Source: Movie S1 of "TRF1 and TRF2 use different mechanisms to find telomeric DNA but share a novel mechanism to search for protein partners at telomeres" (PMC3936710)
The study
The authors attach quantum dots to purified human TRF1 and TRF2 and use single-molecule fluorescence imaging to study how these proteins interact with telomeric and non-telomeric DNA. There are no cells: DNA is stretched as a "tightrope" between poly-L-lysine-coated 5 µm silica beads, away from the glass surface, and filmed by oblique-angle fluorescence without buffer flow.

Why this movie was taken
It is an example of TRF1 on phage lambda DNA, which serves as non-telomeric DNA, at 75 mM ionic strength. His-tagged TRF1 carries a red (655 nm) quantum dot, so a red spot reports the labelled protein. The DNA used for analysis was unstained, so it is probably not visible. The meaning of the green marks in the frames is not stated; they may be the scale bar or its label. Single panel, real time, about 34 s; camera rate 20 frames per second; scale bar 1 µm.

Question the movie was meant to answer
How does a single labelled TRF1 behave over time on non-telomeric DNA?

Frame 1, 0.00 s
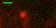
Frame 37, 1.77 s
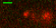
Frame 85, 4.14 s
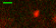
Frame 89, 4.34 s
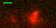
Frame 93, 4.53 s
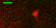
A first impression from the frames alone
Nearly all passing complexes appear on the same side of the DNA. The notes call the blurred patches off-path but not one-sided. In the sheets, clear patches at 4.34, 7.74, 8.87, 14.54, 15.08, 23.31, 24.24, 26.12, 26.31, 27.69, 30.11, 33.01 and 34.00 s all lie on one flank, and the equally wide opposite flank stays almost empty apart from faint haze near 19.41 s. Complexes diffusing freely in an evenly lit volume should visit both sides. Inference: the oblique beam may excite only an inclined slab on that side, defocus may shift images one way, or a bead, surface or second DNA there may supply TRF1. If illumination is responsible, the movie undercounts encounters, and conclusions about poor recruitment cover only half of the approaches.

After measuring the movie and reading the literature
Passing labelled proteins seen on one side only
In three of the paper's five movies, blurred labelled complexes drifting past a stretched DNA show up mainly on one side of it; the cause is untested, but uneven lighting or nearby objects are more likely than any preference of the proteins.

The cause of this asymmetry is untested: no movie shows the beam, free quantum dots alone or stained DNA in the same field. What can be counted is the asymmetry itself.

TRF1 on a stretched lambda DNA should meet complexes arriving from all directions. In Movie S1 the blurred, brief red patches lie almost entirely on the flank opposite the scale bar: 50 runs of frames against 4 in equal bands. Artificial patches placed on the empty flank are recovered at least as often as on the other, and the bias holds through the whole film and along the DNA. The first reader's observation is confirmed.

It is seen strongly in 3 of 5 movies: one of two TRF1 movies and two of three TRF2 movies. S5 has 131 red patches against none. S4 has 91 against 10 in red, and 37 against 1 in green at a lower threshold. S3, TRF1 on telomeric DNA, is even at 25 against 24, and S2, TRF2 on lambda, is weak at 76 against 42. The bias follows the field of view rather than the protein.

Uneven excitation is my best guess, at about even odds. Patches change within 0.1-0.2 s, as freely diffusing complexes would, and haze is dimmer on the empty side in S1 and S5. Two measurements go against it. In S4, and in S2, the haze is brighter on the side with fewer patches. And hiding the S1 patches needs excitation of about one fifth, while the haze falls only to three quarters. Haze is out of focus and may smear across the DNA, so this does not exclude illumination, but it weakens it. A local obstacle or a second strand is the main rival: S1 patches gather near the DNA line, and Figure 3A shows parallel strands. Defocus alone cannot empty a flank.

The first reader's list of causes therefore stands as plausible but undecided. The further claim, that conclusions about poor recruitment cover half of the approaches, is not supported: the paper judges TRF1 from bound complexes and lifetimes. Only someone counting passing complexes in these films would be misled.

I found no report or plot of this in the passages, Figures 2-5 or Figures S4, S5 and S7 that I viewed. The nearest paper opened, PMC4686980, uses the same oblique beam to suppress background on tightropes. The imbalance is real, probably instrumental or geometric, and useful as a caution.

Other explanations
1. Local obstacle or source, such as a bead, surface or second DNA on one flank (about 30%). For: S1 patches cluster near the DNA line; it explains field-to-field variation and does not need the haze to match; Fig 3A shows parallel strands in one field. Against: patches do not persist and are spread along the DNA; beads are bright in Fig 2B but none is seen on the empty S1 flank.
2. Detection optics shifting defocused dots (about 5%). For: the spot is tilted 58, 46 and 30 degrees in S1, S2 and S5. Against: a uniform shift leaves no gap, and S2 is tilted but only weakly biased.
3. Real one-sided approach of TRF1 (under 2%). Against: seen with TRF2, absent in the other TRF1 movie, no flow.
4. Chance or display scaling (about 3%). Against: 50 v 4 runs with comparable recovery on both sides, no clipped zeros.
The remaining 10% is for causes not listed.

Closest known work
Nearest opened: PMC4686980, quantum-dot UvrA2 on DNA tightropes with oblique-angle fluorescence, stating that a near-critical beam reduces background from particles deeper in solution. Same assay and optical principle; passages read report no lateral asymmetry. What is left as new is only the measured left-right imbalance in these movies.
PMC3936710 (source, opened in passages): same data, free complexes treated as background, sidedness not reported.
PMC8914601 (opened): uneven illumination biases counting across a field in TIRF/HILO; surface and cell samples, larger scale.
PMC6811556 (opened): inclined illumination in moss cells; background only.
PMC4630642 (search result only, not opened): out-of-focus quantum-dot 3D tracking.

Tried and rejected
- First blob count without excluding the near-axis zone: 102 up v 363 down; listed up blobs were mostly residual halo at rows 8-10; discarded.
- Blur against distance as a test of an inclined slab: rho -0.23 in S1, flat in S2 and S5; near-axis fits contaminated; does not discriminate.
- Bound-spot brightness v down flank: 0.34 in S1, similar in S2 and S5; may be overlap; unused.
- S3/S4 green in a check took the scale bar as the axis; redone with a fixed axis in a check (S4 green 37 v 1; S3 green too few, 1 v 1).
- Haze as a general marker of illumination: fails, opposite sign in S4 and S2.
- At the lowest red threshold in S4 the sides equalise (138 v 135), and S3 right exceeds left (220 v 131): mainly noise-level peaks, but reported.
- Noise-based camera pedestal: near zero for S1, meaningless in S2 and S5.
- 'Recruitment conclusions cover only half the approaches': not supported; the affinity claim rests on bound counts and lifetimes.

